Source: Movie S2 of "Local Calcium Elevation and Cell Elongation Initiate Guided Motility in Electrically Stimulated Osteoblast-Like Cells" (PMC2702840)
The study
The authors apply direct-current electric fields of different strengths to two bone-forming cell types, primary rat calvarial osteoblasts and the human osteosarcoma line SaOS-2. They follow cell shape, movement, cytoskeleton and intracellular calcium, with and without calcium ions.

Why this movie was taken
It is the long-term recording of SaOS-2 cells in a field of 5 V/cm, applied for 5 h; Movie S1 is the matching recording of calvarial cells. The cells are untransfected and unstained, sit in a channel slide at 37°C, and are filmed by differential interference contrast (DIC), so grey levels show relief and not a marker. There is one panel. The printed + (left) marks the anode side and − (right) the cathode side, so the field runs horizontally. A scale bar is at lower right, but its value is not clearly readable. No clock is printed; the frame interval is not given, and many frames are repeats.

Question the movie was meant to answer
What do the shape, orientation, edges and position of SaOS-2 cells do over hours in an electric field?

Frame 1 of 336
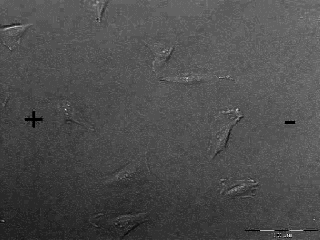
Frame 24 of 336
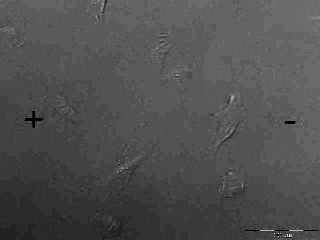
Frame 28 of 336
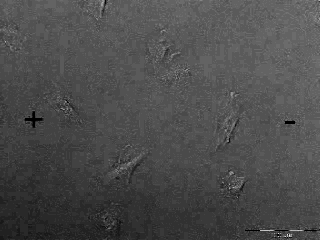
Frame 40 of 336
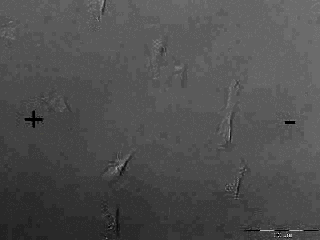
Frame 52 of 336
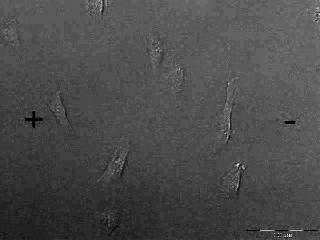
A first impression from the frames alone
An anodally moving cell catches its neighbour, runs alongside it, then throws its largest sheet the opposite way: contact may override the field cue. Seen: the cathodal member makes one of the largest anodal displacements, about an eighth of the field width by eye, at least comparable to the lower-middle cell that the summary singles out. Part of the early shift is withdrawal of its cathodal process. The gap to its neighbour closes steadily (frames 67, 133, 171, 221) until the two touch or overlap at 225-235. Anodal progress then stops, and by 245-257 the cell spreads a broad sheet toward the cathode, away from the neighbour. Its partner also stops shifting anodally and ends slightly more cathodal than at 225. Known: contact inhibition of locomotion suppresses protrusion at the contact and starts a new front elsewhere. Inference: contact repolarised the cell against the field. The notes recorded the cathodal sheet as an unexplained exception. The cell did not fully separate, and a chamber disturbance coincides with the event.

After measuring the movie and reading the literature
Cell reverses after a disturbance; contact unproven
One bone-tumour cell creeping toward the positive electrode settled against a neighbour and later threw a broad sheet the other way, but the sheet began when the chamber was disturbed, about an hour after the two cells had come together, and a cell with no visible neighbour changed at the same moment, so contact cannot be shown to be the cause.

The claim that contact overrode the field rests on one event in one pair, and the test it needs, further collisions with and without field and without a disturbance, cannot be run on these movies.

The behaviour is real. In a 5 V/cm field the cathodal cell of the upper pair crept toward the anode: its rear edge moved from x=183 to 157 between frames 45 and 228, faster than its neighbour and about as fast as the isolated lower-middle cell. The two became parallel spindles side by side. The cathodal cell then spread a curved sheet toward the cathode, its tip advancing 34 px in 15 distinct images, far more than the stage jump of under 2 px.

The proposed cause does not follow. The pair began tip-to-tip or nearly so and appeared to touch at frames 19-38; after reorienting they were closely apposed by about frame 160. That is about 30 distinct images, roughly an hour if they span 5 h, before the sheet, and the rear edge kept moving anodally. Osteoblasts that meet osteoclasts repolarise within minutes. The reversal instead starts at 235-237, when focus changes, particles appear and attached cells shift together.

A step test at 237 against all other times shows who else changed. In 2 of 7 regions, the pair (+19 px) and the top-left cell without visible neighbour (+8 px), the cathodal edge step exceeds every other time. The lower-middle cell's anodal advance paused. Against a chamber-wide trigger, 5 of 7 regions show no unusual cathodal step, the left cell did nothing, the top-left cell was already respreading at 225-233, and the right cell's anodal ruffles preceded the event. The step is largest in the pair, so contact may have chosen the side. That is inference.

Spontaneous protrusion also remains open: the same cell fanned at frames 16-19 and ruffled cathodally at 314-324.

The source paper mentions no collision, reversal or disturbance in its text; Figs 1, 2, 3 and S2 show average orientation and anodal migration. The nearest opened study measured contact responses in electrotaxing corneal cells and suggests that an external cue can override them, the opposite emphasis.

I conclude: a genuine reversal, seen; its cause untested and confounded by a disturbance; contact overriding the field not supported, though a role in choosing the side is not excluded.

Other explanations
1. Contact alone repolarised the cell against the field (about 15%). For: sheet directed away from the neighbour, largest cathodal step of 7 regions, cell body shifts with it. Against: about an hour of apposition first; onset at the disturbance; lower ends stay joined; 1 event. In osteoblasts meeting osteoclasts, protrusions collapsed about 6 min after contact and new ones formed about a minute later.
2. Contact chose the side and the disturbance the time (about 20%). For: fits both the timing and the larger step in the pair. Against: nothing here separates it; 1 event.
3. Spontaneous protrusion, timing by chance (about 10%). For: the same cell fanned at frames 16-19 and ruffled cathodally at 314-324; the top-left cell also cycles. Against: the pair's cathodal step at 237 has no equal elsewhere in the movie.
4. Pure image artefact: excluded for the sheet (stage jump under 2 px, advance 34 px, curved edge in successive images); it explains part of the partner's small cathodal shift.

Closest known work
Nearest: PMC12044391 (opened, passages): corneal epithelial cells in an electric field, contact inhibition and alignment measured by contact position over many contacts. Same question. It suggests an external cue can override normal responses to contact, the reverse emphasis; front contacts on a slower neighbour's rear slow the faster cell. Left as new: only a single, confounded event in SaOS-2.
PMC5482063 (opened, passages): osteoblasts meeting osteoclasts, contact inhibition with distal protrusions in minutes; no field.
PMC9582662 (opened, passages): model of human osteoblast electrotaxis with repulsion and alignment; no observed reversal in the passages.
PMC3042415 (opened, passages): SaOS-2 and calvarial cells at 0.5 V/mm; no collision data in the passages matched.
Abstracts only: PMC8307614 (adhesion in skin sheets resists electrotactic control); PMC4552721 and PMC5988567 (neural crest repolarisation on contact, no field).

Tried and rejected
Energy-threshold edges for the sheet tip: contaminated by particles after 235; replaced by kymograph and ridge tracking. Phase correlation after 245: unreliable where cells change shape, used only for the 233-237 jump; the dead cell gave -3.8 px because its appearance changed and was not used. Right-cell anodal ruffles as evidence of a response to the event: rejected, already present at 230-233. Top-right anodal advance: step -6 px, but 11% of other times are as large, rejected. A uniform cathodal response of all cells: rejected, 2 of 7. Area changes in the pair (28% of times as large), right, left and top-right cells: not unusual. Exact date of membrane contact: resolution too low. Collisions in S1 and S6: none suitable. Field-off as the specific cause: not testable in S2.

